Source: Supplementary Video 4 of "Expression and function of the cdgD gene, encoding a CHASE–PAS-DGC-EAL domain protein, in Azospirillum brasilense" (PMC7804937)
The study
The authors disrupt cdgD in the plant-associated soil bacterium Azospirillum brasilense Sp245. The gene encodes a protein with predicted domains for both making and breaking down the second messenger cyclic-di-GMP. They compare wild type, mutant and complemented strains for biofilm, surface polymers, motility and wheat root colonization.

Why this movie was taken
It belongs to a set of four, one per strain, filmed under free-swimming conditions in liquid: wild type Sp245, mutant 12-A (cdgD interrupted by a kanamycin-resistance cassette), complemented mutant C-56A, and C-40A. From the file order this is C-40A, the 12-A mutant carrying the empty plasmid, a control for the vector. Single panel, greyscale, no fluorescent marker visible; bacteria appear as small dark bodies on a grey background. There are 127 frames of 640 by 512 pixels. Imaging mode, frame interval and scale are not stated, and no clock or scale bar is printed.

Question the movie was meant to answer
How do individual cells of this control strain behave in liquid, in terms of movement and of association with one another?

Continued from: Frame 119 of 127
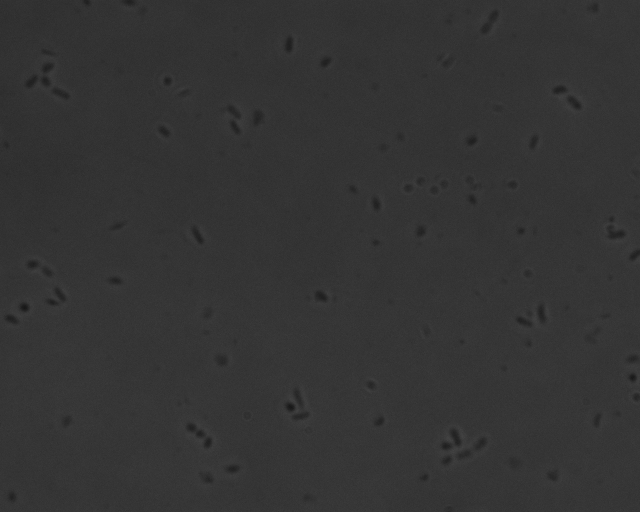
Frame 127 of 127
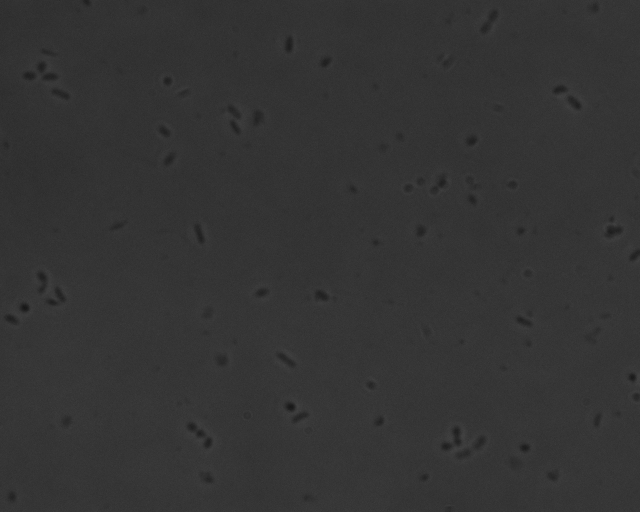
C-40A ends the movie as it began: motile, with mostly reversible contacts and no large clump. The three-body row stays intact. The long rod that is probably its released companion now swims in repeated loops between the row and the dark round body, turning the same way by roughly a right angle per frame at two to three body lengths per frame. Swimming in circles is typical of bacteria close to a surface [PMC5082759], so this cell has a working flagellum and stays near the glass without re-docking. Its visits explain the short contacts at the dark round body. A shorter rod crosses leftward at over four body lengths per frame, and the rod newly beside the stationary cell at right left within a frame.

The branched group loses its lower-end body, which shifts beneath the link and then leaves, so that attachment was reversible too. The upper-left group keeps four bodies, its short ones turning around one another, and the right-edge unit stays at its ringed body. The left-hand pair stops circling: after a swimmer brushes it, it leaves its orbit and comes to rest against two stationary rods, its members still joined.

Frequent swimming with little clumping is compatible with low net cyclic-di-GMP, but nothing here reports that molecule, and this strain alone cannot show that CdgD loss is the cause.

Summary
*Azospirillum brasilense* swims in liquid with a single polar flagellum, and its first, reversible attachment is thought to use that flagellum before polymers fix the cell [PMC8100600]. C-40A swam, stuck and let go without building a large clump. Rods ran in different directions among stationary cells at up to four or five body lengths per frame, which fits flagellar thrust rather than flow. Most encounters ended within a frame or two.

Several contacts lasted. On the left, a body left behind by a broken chain circled one fixed point from about frame 19, was joined by a second cell in frame 41, and the pair made about thirteen turns by frame 120, all in one direction, before stopping against two stationary rods. At upper right, a two-body unit and a rod that arrived at frames 49 and 53 stayed to the end. Late arrivals at the upper-left group (103) and the right edge (102) also stayed. Others were long but reversible: the three-body row's companion arrived at frame 24, moved from one end of the row to the other at 91–93, and left at 117–118; a rod at the top held from 43 to 76.

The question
The movie answers the descriptive question partly. Many C-40A cells swim actively, run, turn, pause and sometimes double back, while others remain on or near the glass. Association is mostly brief, with a minority of bonds that last tens of frames and no large aggregate. Without a time or length scale, true speeds and contact times are unknown. The 12-A movie also shows many stationary cells among swimmers, as expected if the empty plasmid changes little. The wild-type movie has few stationary bodies and C-56A almost none, but image contrast and focal depth differ between the movies, so this cannot be read as an effect of CdgD.

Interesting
The left-hand pair behaves like tethered cells spun by a flagellar motor: the distance to a fixed centre stays constant, the direction never changes, and it halts for one or two frames at 77, 90, 100 and 113–114. Confidence is high for rotation about a fixed point, moderate for a motor as the cause. High-speed imaging with labelled flagella, and a non-motile mutant, would test it.

That pair formed from two separate cells, so unrelated cells can adhere even while a motor turns. Two-body swimmers that stay intact, by contrast, are probably unseparated sisters; confidence is moderate. Membrane dye and mixed, differently labelled strains would distinguish these.

The row's companion slid from one contact to another, then probably swam off in loops near the glass, all turning the same way (frames 118–127). This suggests a hold that can move and release rather than a permanent polar bond. Confidence is moderate. Gentle flow, polymer staining and a cyclic-di-GMP reporter, compared across strains at one focal depth, could test what holds such cells.

